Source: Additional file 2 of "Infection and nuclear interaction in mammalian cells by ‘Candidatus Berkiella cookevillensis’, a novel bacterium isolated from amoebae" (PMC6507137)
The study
The authors work with a coccoid bacterium, 1-3 µm across, isolated from an amoeba in a cooling tower. It does not grow in artificial media, so it is kept in the amoeba Acanthamoeba polyphaga. They add it to amoebae and to cultured mammalian cells and follow the infection by light, confocal and electron microscopy and by qPCR.

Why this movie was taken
It is part of the basic description of the infection in amoebae. It shows live A. polyphaga infected with strain CC99 by transmitted-light microscopy at 1000X (Olympus BX60, DP72 colour camera); no fluorescent marker is mentioned. The clip has consecutive parts, described in the text as A (before 48 h after infection), B (by 48 h) and C (by 72 h). The opening frame is labelled 'CC99: A'; different cells may be shown in different parts. Frame interval and playback speed are not stated. The scale bar reads 100 pixel, with no conversion to micrometres.

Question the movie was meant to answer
What do the bacteria inside the amoebae look like and do they move, and does this differ between the parts?

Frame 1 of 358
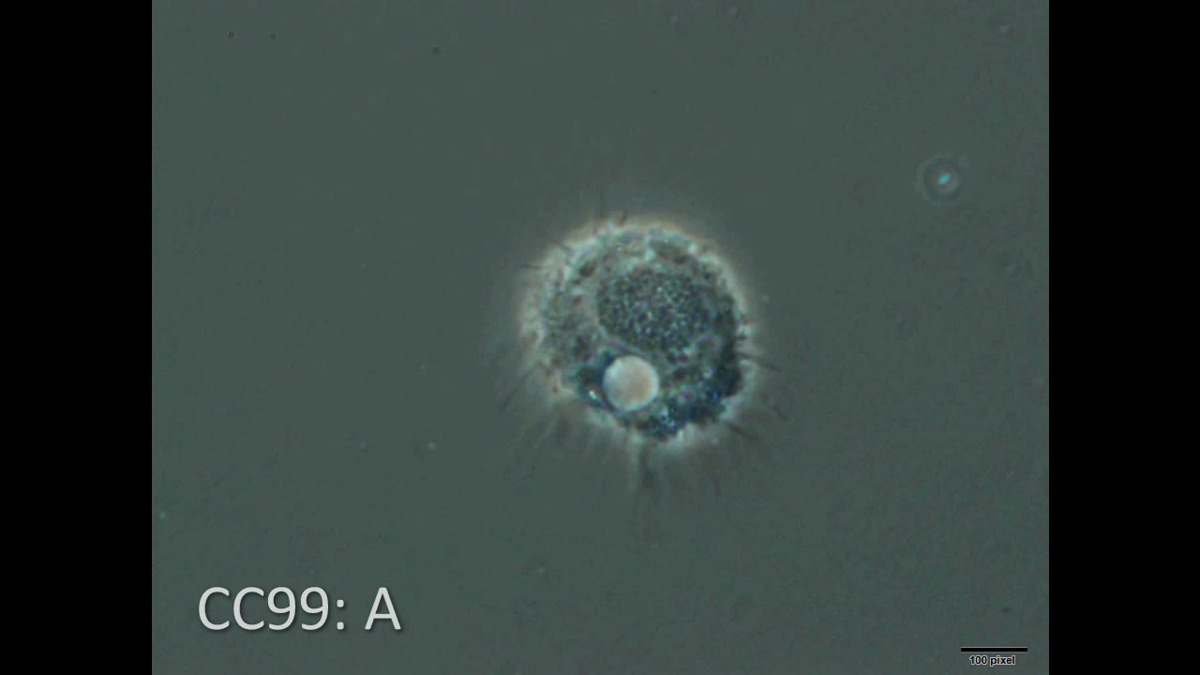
The system is a predatory amoeba that has become the home of a bacterium it would normally digest. *Acanthamoeba* crawls and feeds using its actin cortex, engulfs bacteria into phagosomes and destroys them by fusing these with lysosomes, while a contractile vacuole repeatedly fills and expels excess water. CC99 escapes this fate and depends on the host to multiply; earlier descriptions of *Berkiella* place it inside the host nucleus. The movie asks how the intracellular bacteria look and whether they move as infection advances.

Here, before 48 h, the amoeba is rounded but its surface still bears fine, tapering acanthopodia, so its actin-supported cortex appears intact. A large, rounded compartment, about half the cell's width, is packed with fine granules that are probably bacteria. It could be an enlarged, infected nucleus, since the single prominent nucleolus of a healthy *Acanthamoeba* nucleus is not evident, but a bacteria-filled vacuole is also possible without a DNA or membrane marker. The smooth, clear sphere beside it is probably the contractile vacuole, and the dense, granular cytoplasm near that edge may hold food vacuoles, reserves or more bacteria. One still frame cannot show whether the granules move.

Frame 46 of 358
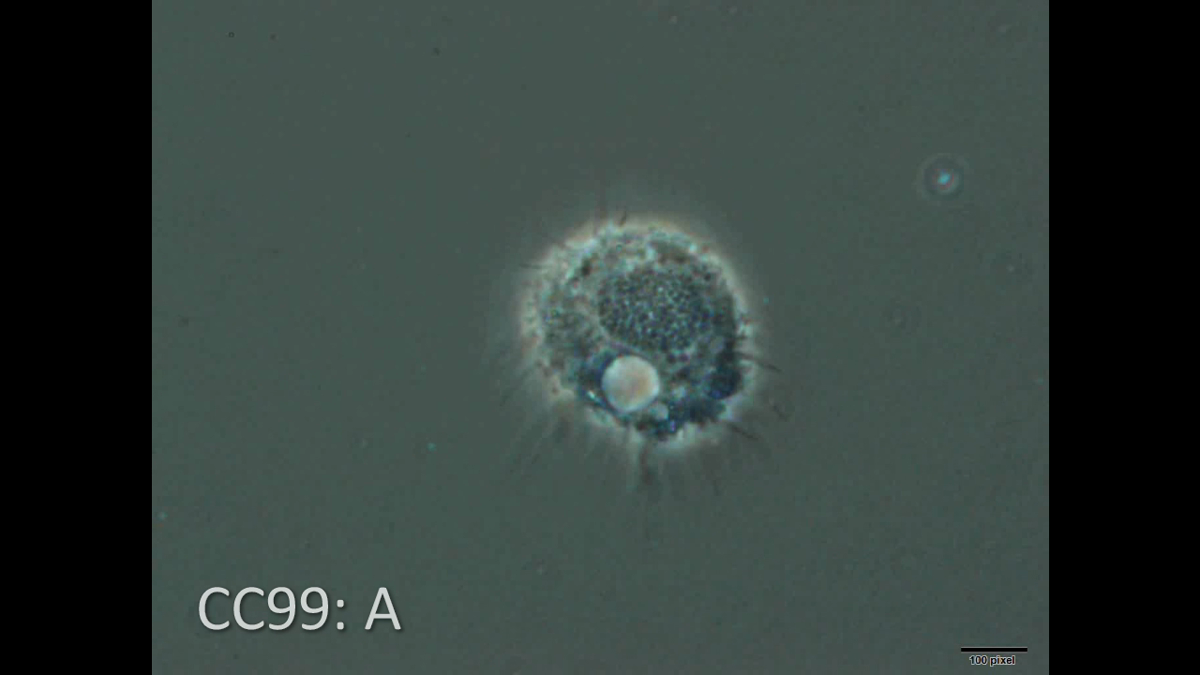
The amoeba stays in place but remains active inside, probably still handling water and membrane traffic. The large clear sphere widens slowly, by about 2% of its diameter, as a contractile vacuole does while it collects water between discharges, though another swelling vacuole could do the same. Small pale vacuoles become clearer beside it and near the adjacent cell edge. They could be water-filled vesicles of the same system, endocytic vacuoles or structures drifting into focus; none is seen fusing with the sphere.

The bacteria-like granules show no movement of their own. Their fine pattern keeps almost the same arrangement, neighbour beside neighbour, while the host cytoplasm around the compartment rearranges visibly. So the host's organelles are being moved about, and the granules inside the compartment are held nearly still, probably because they are tightly packed. The acanthopodia hold their arrangement, so the cortex still looks intact without crawling.

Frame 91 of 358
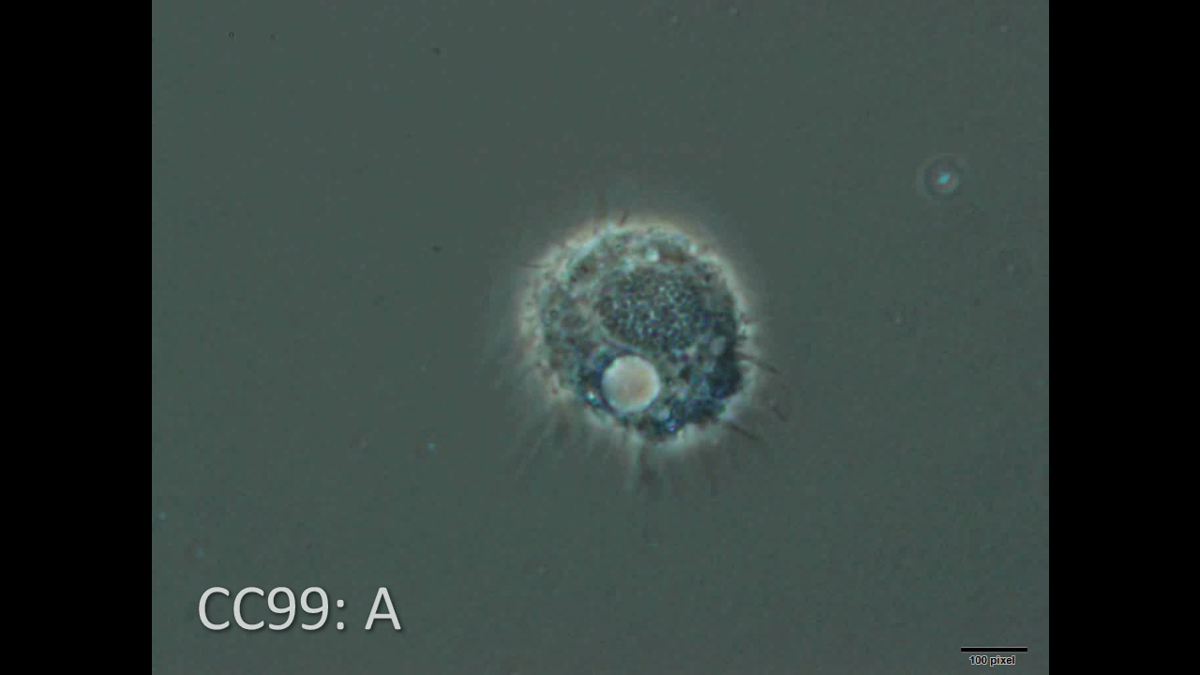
The infected amoeba holds steady, with its bacteria-like granules still confined to one compartment and still not moving past one another. A thin, pale, curved border separates the compartment from the cytoplasm on the side facing the large sphere, which fits an enclosing membrane, nuclear or vacuolar. The granules shift together by about 1% of the compartment's width and keep their neighbours, so they behave like one packed mass carried by the host, and not like cells swimming or jostling independently. The cytoplasm beside the compartment changes its pattern much more, so movement inside this cell belongs mainly to the host.

The large sphere continues its slow swelling, by a further 1-2% in diameter, which supports a filling contractile vacuole. A small vesicle near the cell edge becomes a clear, rounded vacuole, while the one beside the sphere remains without visible fusion. The acanthopodia persist too, so the host shows no sign of lysis or bacterial release.

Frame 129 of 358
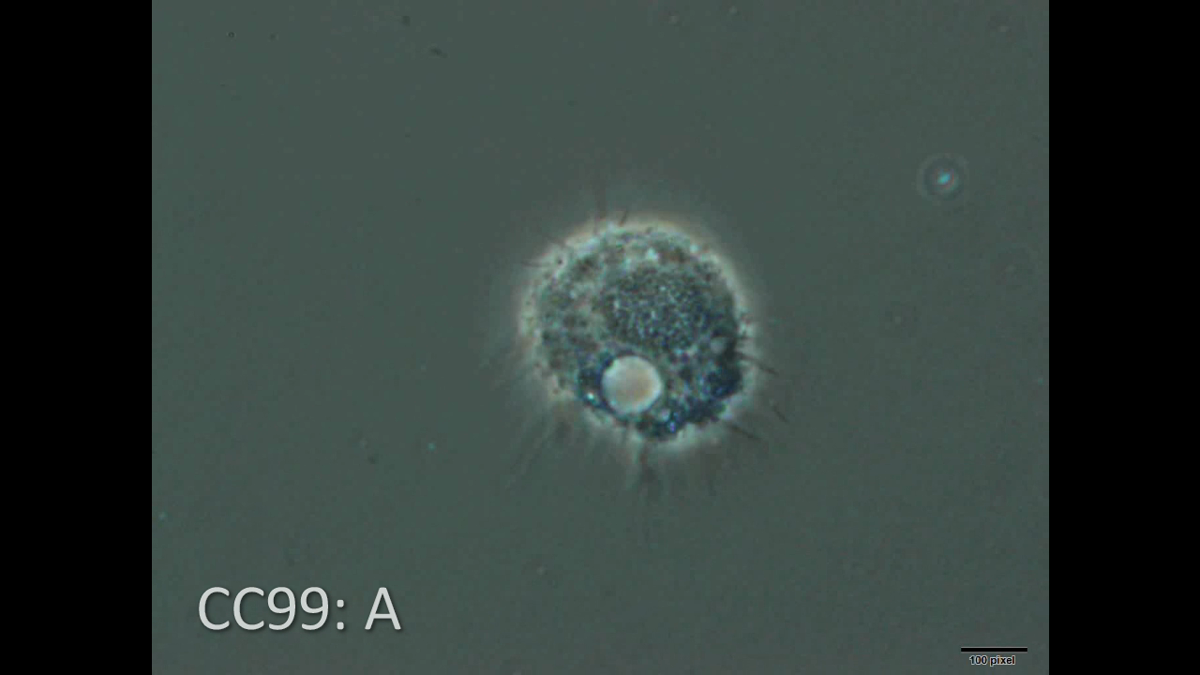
The amoeba is probably still collecting water. The large clear sphere keeps widening steadily, by another 1-2% here and about 5% in diameter since the start, and its edge presses closer to the small pale vacuole beside it. Slow, one-way swelling is what a contractile vacuole does between discharges, as pumped ions draw water into its bladder. No vesicle is seen fusing and no expulsion occurs, so another swelling vacuole remains possible. If it is the contractile vacuole, this infected host is still regulating its water.

The bacteria-like granules stay packed and do not visibly move among themselves. Since the start of part A their whole pattern has slid as a block, by about 3% of the compartment's width, with nearly every granule keeping its neighbours. The host cytoplasm has rearranged far more over the same time. This block-like shift points to the host moving or turning the compartment, with bacteria that are immobile or jammed at this stage. The acanthopodia keep their arrangement, with no crawling or lysis.

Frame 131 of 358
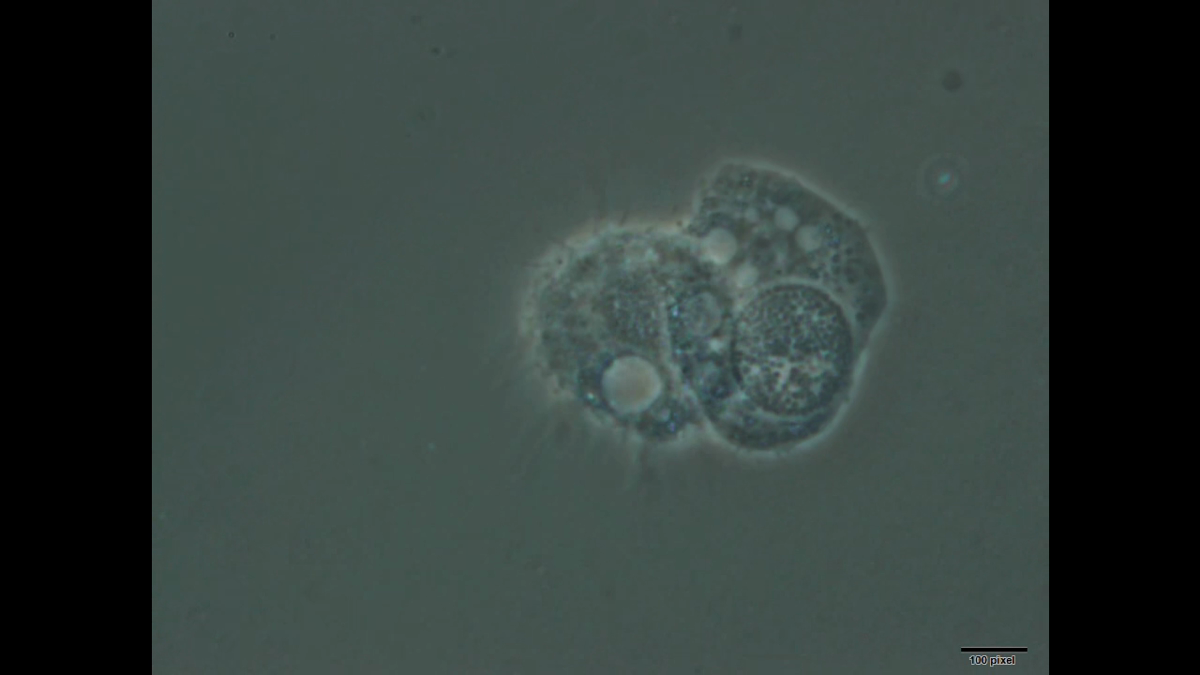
The first amoeba has not been joined, invaded or burst by another. The clip is dissolving into a different infected cell, probably the start of part B (by 48 h), so the apparent contact between them is not biological.

The new amoeba carries its granules, probably CC99, in a nearly spherical compartment with a sharp, continuous border, as expected of an intact membrane under some internal pressure. The granules look more discrete than in the first cell, with clear gaps between them, so these bacteria may have more room to move; no motion can be judged yet. The host is flattened and angular, suggesting it is still spread on the surface by its actin cortex, and it holds several small clear vacuoles. A fainter round body beside the compartment could be a vacuole or the host nucleus. If it is the nucleus, the bacteria would be in a vacuole, but the overlapping images leave this open.

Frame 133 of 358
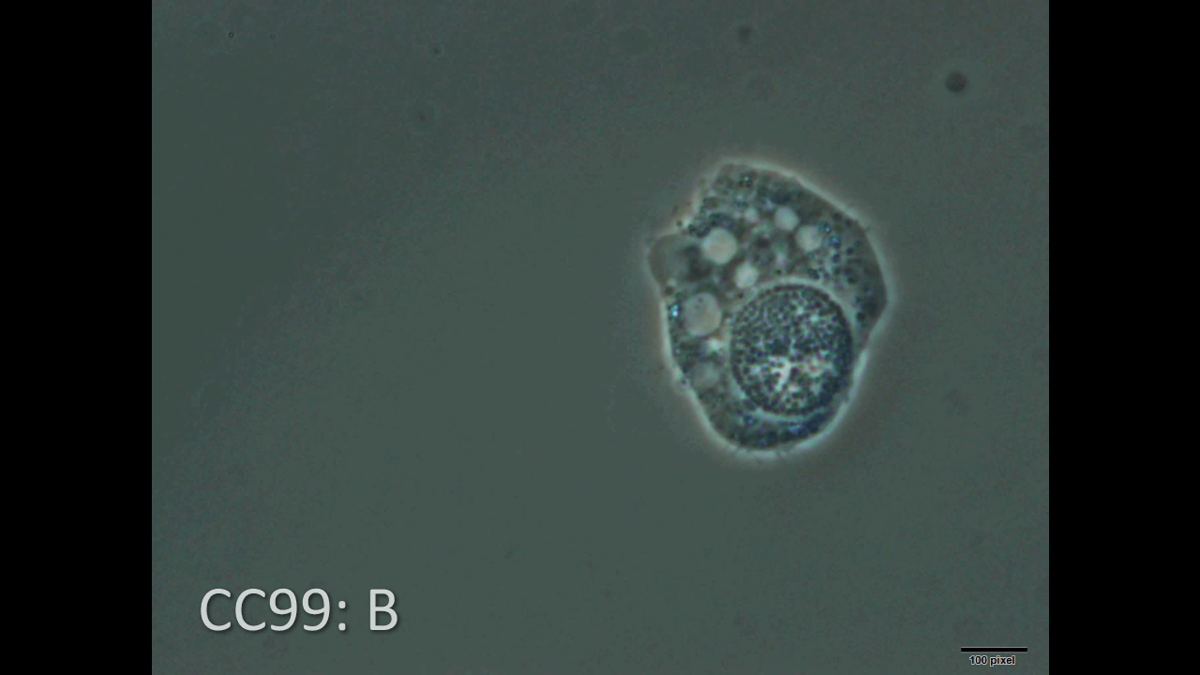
By 48 h (part B is now confirmed), this amoeba appears to house a dense bacterial population inside one intact compartment. With the first cell gone from view, the compartment resolves into many separate, dark, rounded bodies of similar size, as expected of coccoid CC99. Pale, branching gaps remain between them, probably fluid-filled space that could allow movement, but the gaps keep their pattern over this very short interval, so motion is still unproven.

The fainter round body I considered as a possible nucleus now looks like another pale vacuole, with a few small specks but no nucleolus. Since no separate nucleus is evident, an infected, swollen nucleus becomes more likely, though one could lie out of focus.

The host still looks alive: its border is continuous, short fine projections remain at its edge, and a smooth, granule-free lobe bulges beside the vacuoles. That lobe is probably actin-rich hyaline cytoplasm of a pseudopod, or possibly a bleb. Dark granules in the surrounding cytoplasm could be mitochondria, reserves or bacteria.

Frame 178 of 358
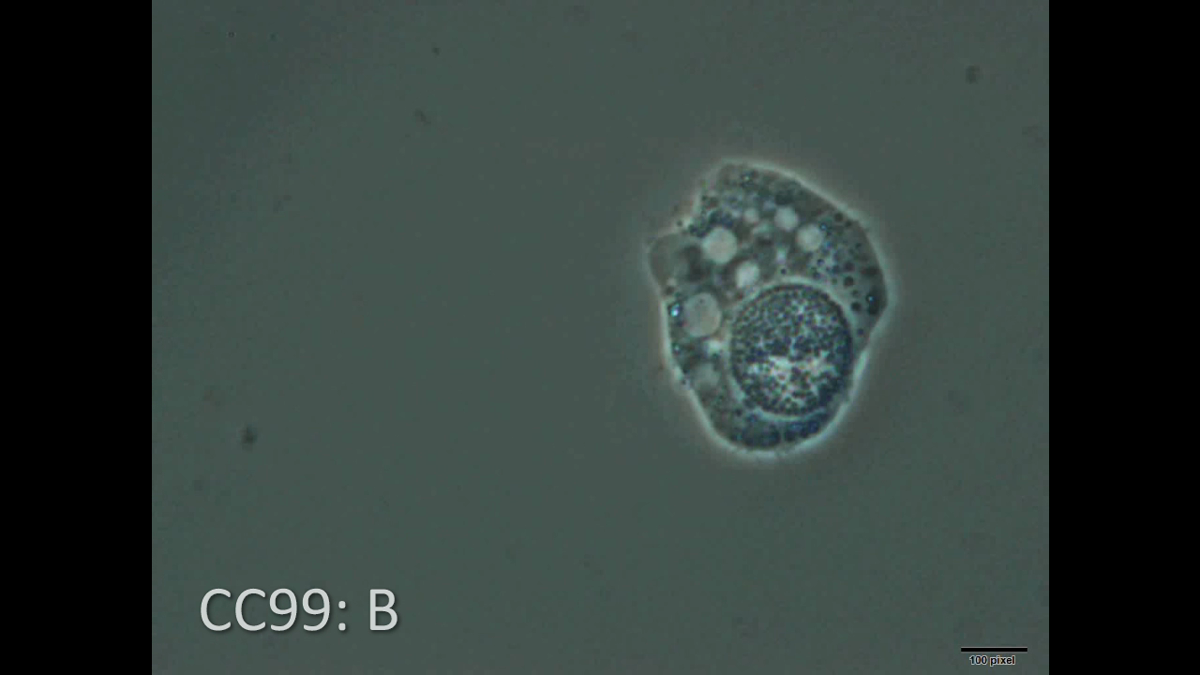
The bacteria, if these granules are CC99, now move, but only where there is open fluid. Granules shift and trade places along the branching pale gap, which reshapes into a broader, more horizontal band, and at a second small spot near the border in the opposite half. Together these places cover about a third of the compartment. Elsewhere the packed granules hold their positions almost exactly, so focus change or whole-cell drift cannot explain the movement. Crowding probably jams most of the bacteria while the fluid frees those beside it. With no granule tracked, Brownian jostling and active motility remain indistinguishable.

The membrane still contains them, with no visible leak. Dark, rounded bodies in the cytoplasm near the cell edge away from the smooth lobe also shuffle and change neighbours, probably organelles or reserves carried by streaming, though stray bacteria cannot be excluded. The vacuoles, smooth lobe and outline hold. Particles drift past in the medium while the amoeba keeps its place, so it is probably still anchored.

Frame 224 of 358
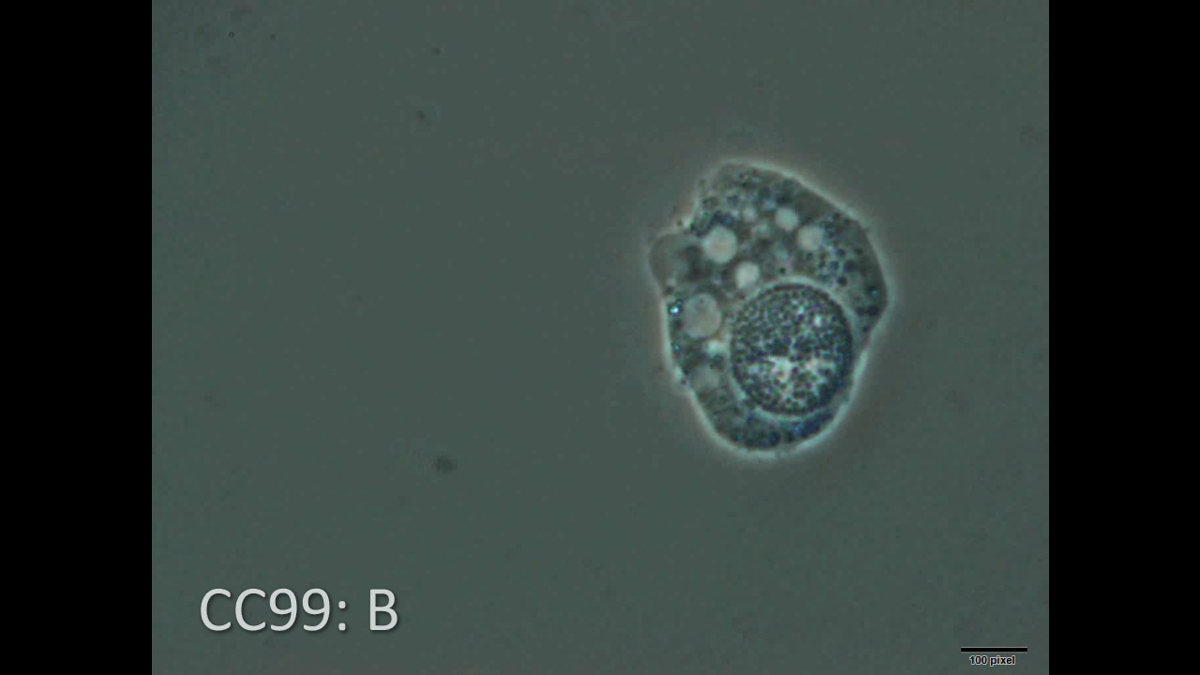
The bacteria, if these granules are CC99, keep moving in the same two fluid-bordered places without spreading the movement further. The pale gap breaks from a horizontal band into irregular branches, and the second active spot, near the border on the opposite side, opens into a clearer space. The packed granules between and around them stay where they were. The gap itself remains in the same half, so the bacteria are not mixing through the compartment. This favours local jostling of the few cocci with room, perhaps around a fluid pocket or host remnant that excludes the rest. Active motility of those few still cannot be ruled out.

The dark bodies in the cytoplasm along the host's edge continue to shuffle and change neighbours, so cytoplasmic movement goes on there. The host's outline and smooth lobe hold, and its vacuoles neither swell nor discharge noticeably. The amoeba thus neither crawls nor lyses here, and no bacteria are seen escaping.

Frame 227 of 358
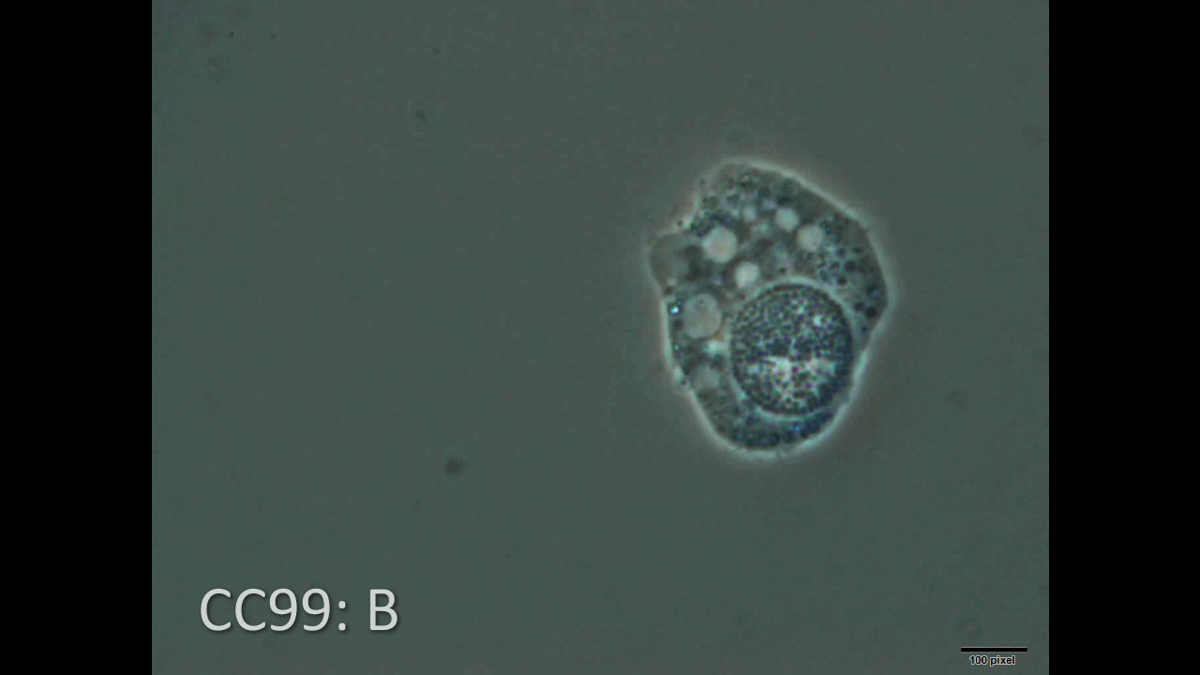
The bacteria, if these granules are CC99, show the same restricted movement over these few frames. Cocci shift at the margins of the pale gap and in the small clearing on the opposite side, and the gap's branches draw into a slightly more band-like shape. Its break-up into branches is therefore better read as back-and-forth fluctuation than as a lasting change. The packed granules elsewhere do not move, so there is no mixing across the compartment. Brownian jostling and weak active motion of the free cocci both remain possible.

The dark bodies near the host's edge also move slightly from frame to frame, while its vacuoles, smooth lobe and outline hold. A particle outside drifts on while the amoeba stays put, consistent with continued anchoring. There is no crawling, vacuole discharge or bacterial escape in this brief interval.

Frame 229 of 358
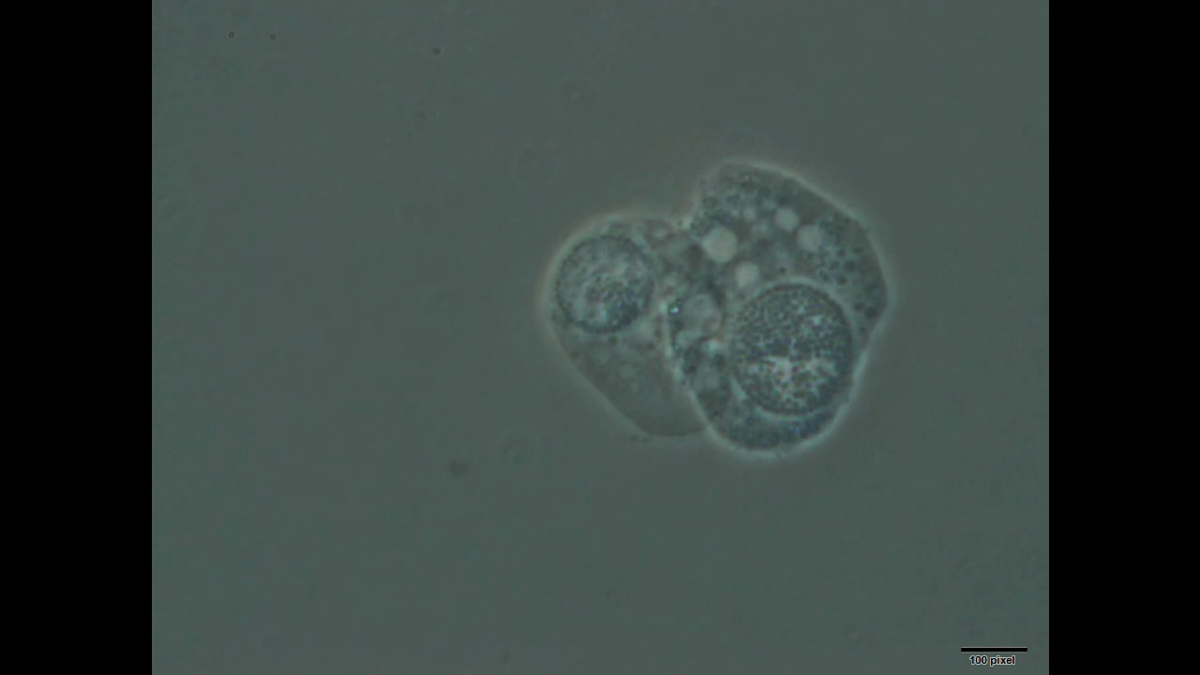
The amoeba from part B has neither fused with another nor let its bacteria out. The clip is dissolving into a different infected cell, probably the start of part C (by 72 h), so the apparent contact between them is not biological.

The incoming amoeba also keeps its granules, probably CC99, inside a round, sharply bordered compartment, so containment by a membrane seems to hold in this cell too. The compartment is somewhat smaller than the one in part B and looks less evenly filled: dark granules gather in one region, with pale patches around them. If those patches are fluid, the bacteria have more room to move. A smaller compartment at a later stage does not mean that it shrank, because this is another host, perhaps infected later or with fewer bacteria.

This host's cytoplasm looks paler and less granular, perhaps because it is thinly spread or depleted of reserves, though the fading overlap also lowers contrast. Motion cannot be judged yet.

